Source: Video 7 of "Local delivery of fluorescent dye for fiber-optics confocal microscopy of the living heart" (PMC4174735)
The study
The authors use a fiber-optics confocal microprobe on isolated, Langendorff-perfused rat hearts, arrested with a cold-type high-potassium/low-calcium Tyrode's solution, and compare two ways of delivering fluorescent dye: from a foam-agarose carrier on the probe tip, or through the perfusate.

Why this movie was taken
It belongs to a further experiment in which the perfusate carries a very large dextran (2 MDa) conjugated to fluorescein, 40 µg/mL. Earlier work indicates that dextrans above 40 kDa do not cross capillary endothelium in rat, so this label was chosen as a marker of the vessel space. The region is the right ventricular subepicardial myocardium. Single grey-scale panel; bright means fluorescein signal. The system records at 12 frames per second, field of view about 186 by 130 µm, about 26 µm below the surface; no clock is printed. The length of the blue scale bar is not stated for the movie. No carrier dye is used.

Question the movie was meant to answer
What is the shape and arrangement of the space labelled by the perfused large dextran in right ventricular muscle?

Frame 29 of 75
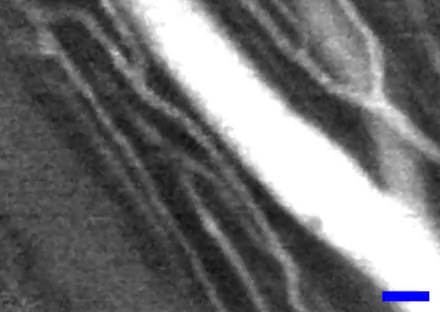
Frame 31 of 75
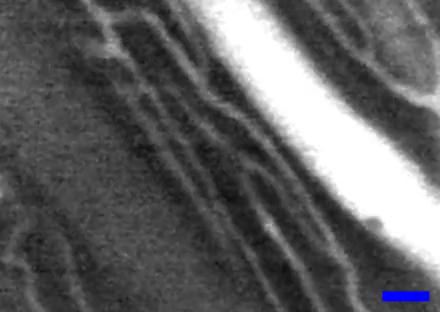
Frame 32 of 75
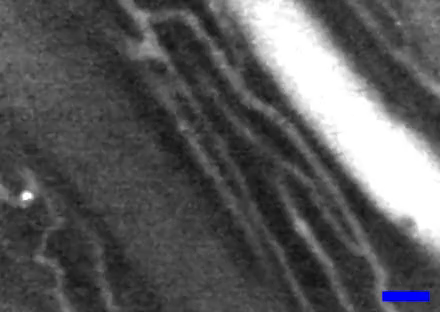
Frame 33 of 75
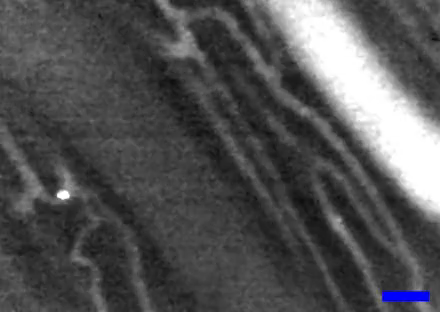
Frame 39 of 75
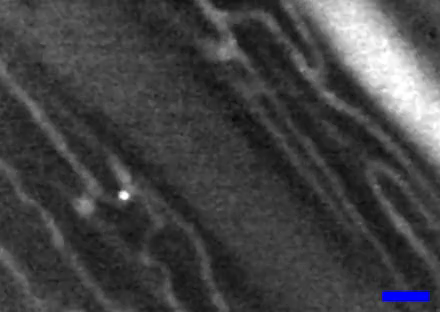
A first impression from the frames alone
Wide capillary-free bands of weak, uniform dextran signal, sometimes edged by extra-dark strips. Seen: the band is about 45 µm across, smooth, far dimmer than any lumen but brighter than the muscle strips, and has darker flanks. No sharp capillary crosses it, although capillaries are sharp on both sides. The notes favour a deep, out-of-focus vessel. However, small vessels stay sharp over or along the second large vessel, so a purely deep vessel need not remove the in-focus capillaries here. Inference: the band may be a deep artery or vein with a capillary-poor margin or a wall that excludes dextran (dark flanks). It could also be a connective-tissue cleft or a subepicardial lymphatic holding dilute dextran. The last two would mean that some labelled space is not blood vessel, which bears directly on the movie's question.

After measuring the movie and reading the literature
Dim grey bands without capillaries in heart muscle
In one movie of a rat heart perfused with a very large fluorescent sugar, three strips of tissue running along the muscle show a faint, even glow and almost no sharp capillaries; they stay with the tissue where this could be checked, but the movie cannot tell whether they are blood vessels lying out of focus or spaces outside the blood vessels holding a little dye.

The cause of the bands is untested: this needs a z-stack, an unlabelled heart, or dye washout, and the movie offers none. What follows is one movie of one heart.

A 2 MDa fluorescent dextran was perfused through an arrested rat heart to mark the inside of vessels. I registered the 75 frames into a strip of tissue and measured three bands. The main one, A, stays with the tissue as the probe moves. It is 34-39 µm wide at half height in 8 of 8 frames, with a grey level of 64-74 against 27-49 in its flanks. Detected capillaries on its two sides are 57-66 µm apart on 22 of 22 lines in its middle part, against a typical 14 µm elsewhere. Band B is 27-31 µm wide, in 4 of 4 frames. Band C is only about 18 µm wide and contains a faint profile, so it is the weakest case.

The extra-dark flanks of A are mixed. The right flank is darker than the darkest strip between neighbouring capillaries in 4 of 11 frames, and the left flank is darker than the strips beyond it in 4 of 5.

I think a large vessel just outside the 10 µm optical section is the likeliest content, at about 45%. The one usable large blurred vessel in the movie also has small vessels at its margins and none seen across its centre, although a bright lumen can hide them. Several results go against this reading. Band B is flat-topped in 4 of 4 frames, with edges of 3-7 µm, and A's left edge is as sharp. No band passes into a bright lumen. A thinner blurred vessel in frames 20-26 has sharp small vessels beside or over it.

A cleft or lymphatic with dilute dextran (about 30%) fits the shape of B. In Video 4, with dye from the tip carrier, one or two bright bands 20-30 µm wide run along the fibres, and lymphatics of 20 µm and more are known. But large dextran is not expected to leave capillaries, and no leak is seen. Autofluorescence cannot be excluded. A processing halo is unlikely, from one place measured.

The atrial dextran movie shows no such band in the 16 frames viewed. Figures 5 and 6, the supplement and the passages I read do not mention the bands. What is new is only their description.

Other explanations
1. Space outside blood vessels (connective-tissue cleft or subepicardial lymphatic) with dilute dextran: about 30%. FOR: flat top and fairly sharp edges of B and sharp left edge of A. Video 4 (tip-carrier dye, dye-free perfusate) shows one or two fibre-parallel bright bands about 20-30 µm wide in frames 71-75; the authors say dye entering vessels there is washed out. Lymphatic capillaries are given as 20-100 µm. Isolated guinea-pig hearts leak more fluid when perfusate colloid is diluted. AGAINST: the paper cites work that dextrans above 40 kDa do not cross rat capillaries; no leak, valve or blind end seen; Video 4 bands may be surface dye or a stagnant vessel and are narrower than A. No test here is positive for dextran outside vessels. 
2. Autofluorescence of collagen or elastin, or dye-free haze: about 15%. Not testable: no unlabelled-heart movie. 
3. Display, fixed probe pattern or filter halo: about 5%. AGAINST: A moves with tissue; muscle beside the far brighter vessel is not darkened (53 against 49-51; one place). 
4. Ordinary muscle with capillaries slightly out of focus: about 5% for A and B, more for C, which is only 17-18 µm wide and contains a faint profile.

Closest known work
Nearest paper opened: PMC3926219 (passages), review of cardiac lymphatics: same tissue layer and calibre range (20-100 µm and more); differs in having no perfused dextran and no grey bands. PMC4174735 (opened): the source, same movie, bands not described. PMC4057311 (opened, passages): guinea-pig hearts leak more transudate with diluted colloid; no 2 MDa dextran, no imaging of clefts. By abstract only: PMC8329222 (capillary-free zones around retinal vessels, other organ) and PMC7459314 (3D rat heart capillary network). Left as new: only the record and widths of three such bands in one dextran movie; no cause is shown. Seven searches (27-30, 33, 34, 38) found no paper on such bands, which does not prove absence.

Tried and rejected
The first mosaic, without limits on vertical shift, made band B seem to run into the large vessel; this vanished with limited shift and is not used. First ridge count failed, redone. Single-edge fits caught neighbouring capillaries and are not used. The large-vessel profile crashed in a check, redone in a check. Band A's right edge (7.5-17.9 µm) is stretched by a shoulder. Fixed patches named 'muscle strip b/w caps' in a check (61-65) lie too near capillaries to be used as muscle. Texture inside bands (smoothed SD 3.6-6.7) had no control. Decay with time not used: the background falls from about 42 to 24 in the first 40 frames. My first report undercounted the dark flanks: the left flank supports them in 4 of 5 frames; it also gave Video 4 bands as up to 40 µm, corrected to 20-30.

